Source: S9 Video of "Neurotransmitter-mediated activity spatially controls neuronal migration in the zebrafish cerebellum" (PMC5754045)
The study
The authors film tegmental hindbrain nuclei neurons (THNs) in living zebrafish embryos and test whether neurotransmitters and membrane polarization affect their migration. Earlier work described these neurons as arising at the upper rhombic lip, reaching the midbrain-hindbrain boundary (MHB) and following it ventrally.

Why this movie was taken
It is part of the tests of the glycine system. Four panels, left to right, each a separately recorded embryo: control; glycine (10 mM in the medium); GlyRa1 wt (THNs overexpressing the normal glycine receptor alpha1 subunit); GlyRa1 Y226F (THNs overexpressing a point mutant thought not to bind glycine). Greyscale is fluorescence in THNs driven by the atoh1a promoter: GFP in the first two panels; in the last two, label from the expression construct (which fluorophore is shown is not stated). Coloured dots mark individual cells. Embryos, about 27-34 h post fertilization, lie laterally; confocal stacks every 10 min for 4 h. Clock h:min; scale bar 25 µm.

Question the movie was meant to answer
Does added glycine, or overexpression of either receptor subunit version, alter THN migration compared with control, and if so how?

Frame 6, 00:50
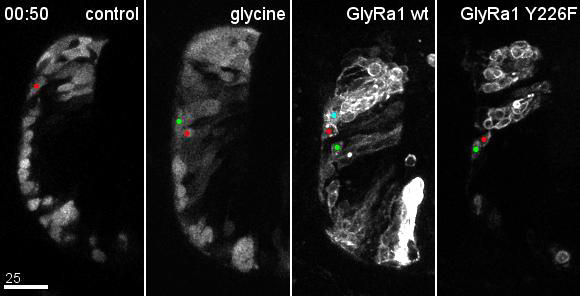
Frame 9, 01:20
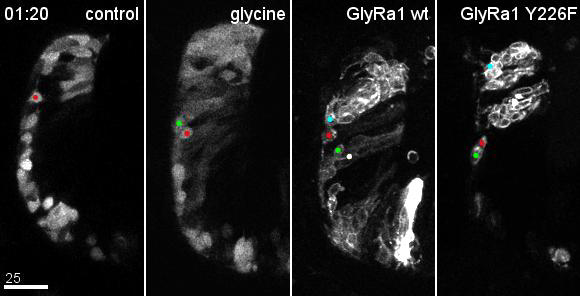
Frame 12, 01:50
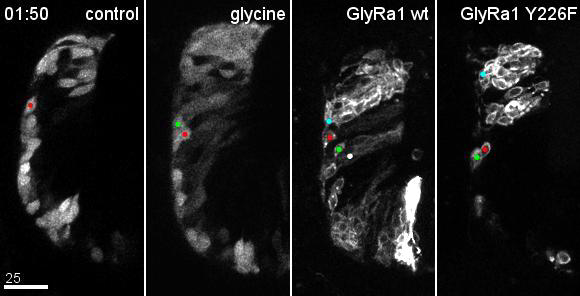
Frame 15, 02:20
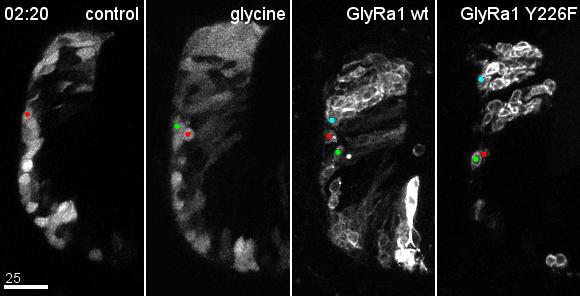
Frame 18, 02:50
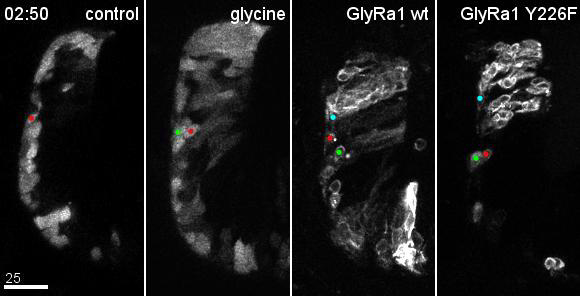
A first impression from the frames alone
A thin beaded strand lies along the boundary before the dorsal lip neuron takes that route. Seen: from about 01:10 to 01:50 a faint line of puncta runs along the boundary past the lip groups toward the leading pair. The lip neuron marked at 01:20 then slides to the boundary and moves down the same line, fastest from 02:20 to 03:20. The notes do not describe this strand. Inference: it could be the leading process of that neuron, laid down about an hour before its soma moved. It could also be a trailing process or retraction fibres left by the pair, which followers might use as a track. The two readings give opposite causal orders: a self-laid path, or a path inherited from pioneers.

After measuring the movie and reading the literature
Beaded line real, but follower's track is doubtful
In one zebrafish embryo a faint beaded line of labelled membrane does run along a brain boundary, but whose membrane it is cannot be told, and the one cell said to follow it may be two different cells, because the paper's own figure gives the cell at the end of that route a different starting place.

Whose membrane forms the strand, and whether any soma uses it, could not be tested: the movie is a one-colour, compressed projection at 10 min steps. What follows rests on one Y226F embryo and one follower cell.

Tegmental hindbrain neurons leave the upper rhombic lip, reach the midbrain-hindbrain boundary and turn ventrally. The first reader saw a beaded strand there and asked whether the follower laid it or inherited it from neurons ahead.

The strand is real. It spans about 32 µm and fills 61-82% of rows between y 92 and 130 in frames 7-12, against 8-42% in frames 1-6 and none in a flank column. Display brightness steps up at frame 7. Corrected against lip cells or a ventral cell, the strip between the lip groups still exceeds frames 2-6, but frame 1 is close to frame 8, so the onset is not clean. A focus shift cannot be excluded. Fig 5A prints the strand at 0' and 30'.

Neither proposed owner fits clearly. By eye, a dark gap separates line and marked lip neuron in frames 9-11, while processes from both lip groups reach it. The beads seem to end above the leading pair in frames 10-11, yet ridge signal remains at y 130-140 in frames 8, 9 and 12, so that link is only weakly excluded. Row coverage drops in frames 13-15, although the strip between the groups stays bright in 13-14. I infer, at about 58%, tips and thin processes of several waiting neurons. Similar lines are clear in one control movie and probable in a second, of four opened. The paper already describes such shapes.

The moving soma is uncertain. Registered on the red-dotted neuron, Fig 5A's green cell ends about 3 px from the video's cyan cell but starts in the second lip group near (486, 120), not the dorsal lip near (489, 66); the figure's red cell, near the cyan dot in frames 13 and 16, stays behind. An identity switch in one of them is about 65% likely. Against this, coordinates were read by eye and cells can overlap. Cyan steps of 15-49 µm/h in frames 15-21 look fast, but the whole-track average of about 14 µm/h lies within the upper range of Fig 5D, so speed is weak evidence.

Earlier axons serving as a scaffold is already proposed for zebrafish facial neurons, and granule neurons migrate in chains. This movie cannot decide between the two causal orders. What remains is a caution about one cell's marked route.

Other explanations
1) Leading process of the cyan-marked neuron alone: about 15%. For: same line; short taper below that cell in frames 13-17; strip brightness stays up in frames 13-14. Against: dark gap between line and marked cell in frames 9-11; cell identity disputed.
2) Trailing process or retraction fibres of the leading pair: about 12%. For: line ends close above the pair, ridge at y 130-140 in up to 60% of rows in frames 8-12, short rear spike on the red cell in frame 16. Against: the red cell came from x 490, not down the boundary; the upper strip is weak in frames 2-6 (though not in frame 1), when older fibres should be strong.
3) Debris, skin or another depth brought in by a focus or tissue shift: about 12%. For: appears in one step with a brightness jump; similar puncta lie on the midbrain side. Against: it follows the boundary, meets cell processes, and resembles lines in S2.
4) Compression or gain artefact: about 3%. The line is also in printed Fig 5A, and the flank column is empty.

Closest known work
Nearest: PMC5754045 (source, passages and figures opened): same neurons; elongated shapes and leading processes described, strand printed but not discussed. PMC2857861 (passages opened): zebrafish facial branchiomotor neurons pay out axons behind them and the tract 'seems to serve as a scaffold' for later neurons; the inherited-path idea in another neuron type. PMC2766073 (passages opened): cerebellar granule neurons migrate in Cadherin-2-dependent chains; same region, later cells, no such strand in the passages read. PMC6132429 (passages opened): follow-up on glycine in the same neurons; about speed. Abstract only: PMC5055392, PMC3356577, PMC13753874. Distel et al., the source's reference on axonogenesis in these neurons, was not found and not read. Left as new: no biological finding; only the disagreement between S9 and Fig 5A over one cell's origin, for which I saw no remark in the passages read.

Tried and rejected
Three scripts failed. Brightness step as sole cause of onset: unlikely by two references, but frame 1 is nearly as bright as frame 8 and the data are compressed. Noise: rejected by the flank column. Mutant specificity: not supported, as S2 has similar lines. Growth front: none resolved at 10 min. Clean gap to the leading pair: dropped as a firm claim, since ridge remains at y 130-140 in some frames. Speed as proof of mis-tracking: dropped to weak support, since the whole-track average is within the published range.

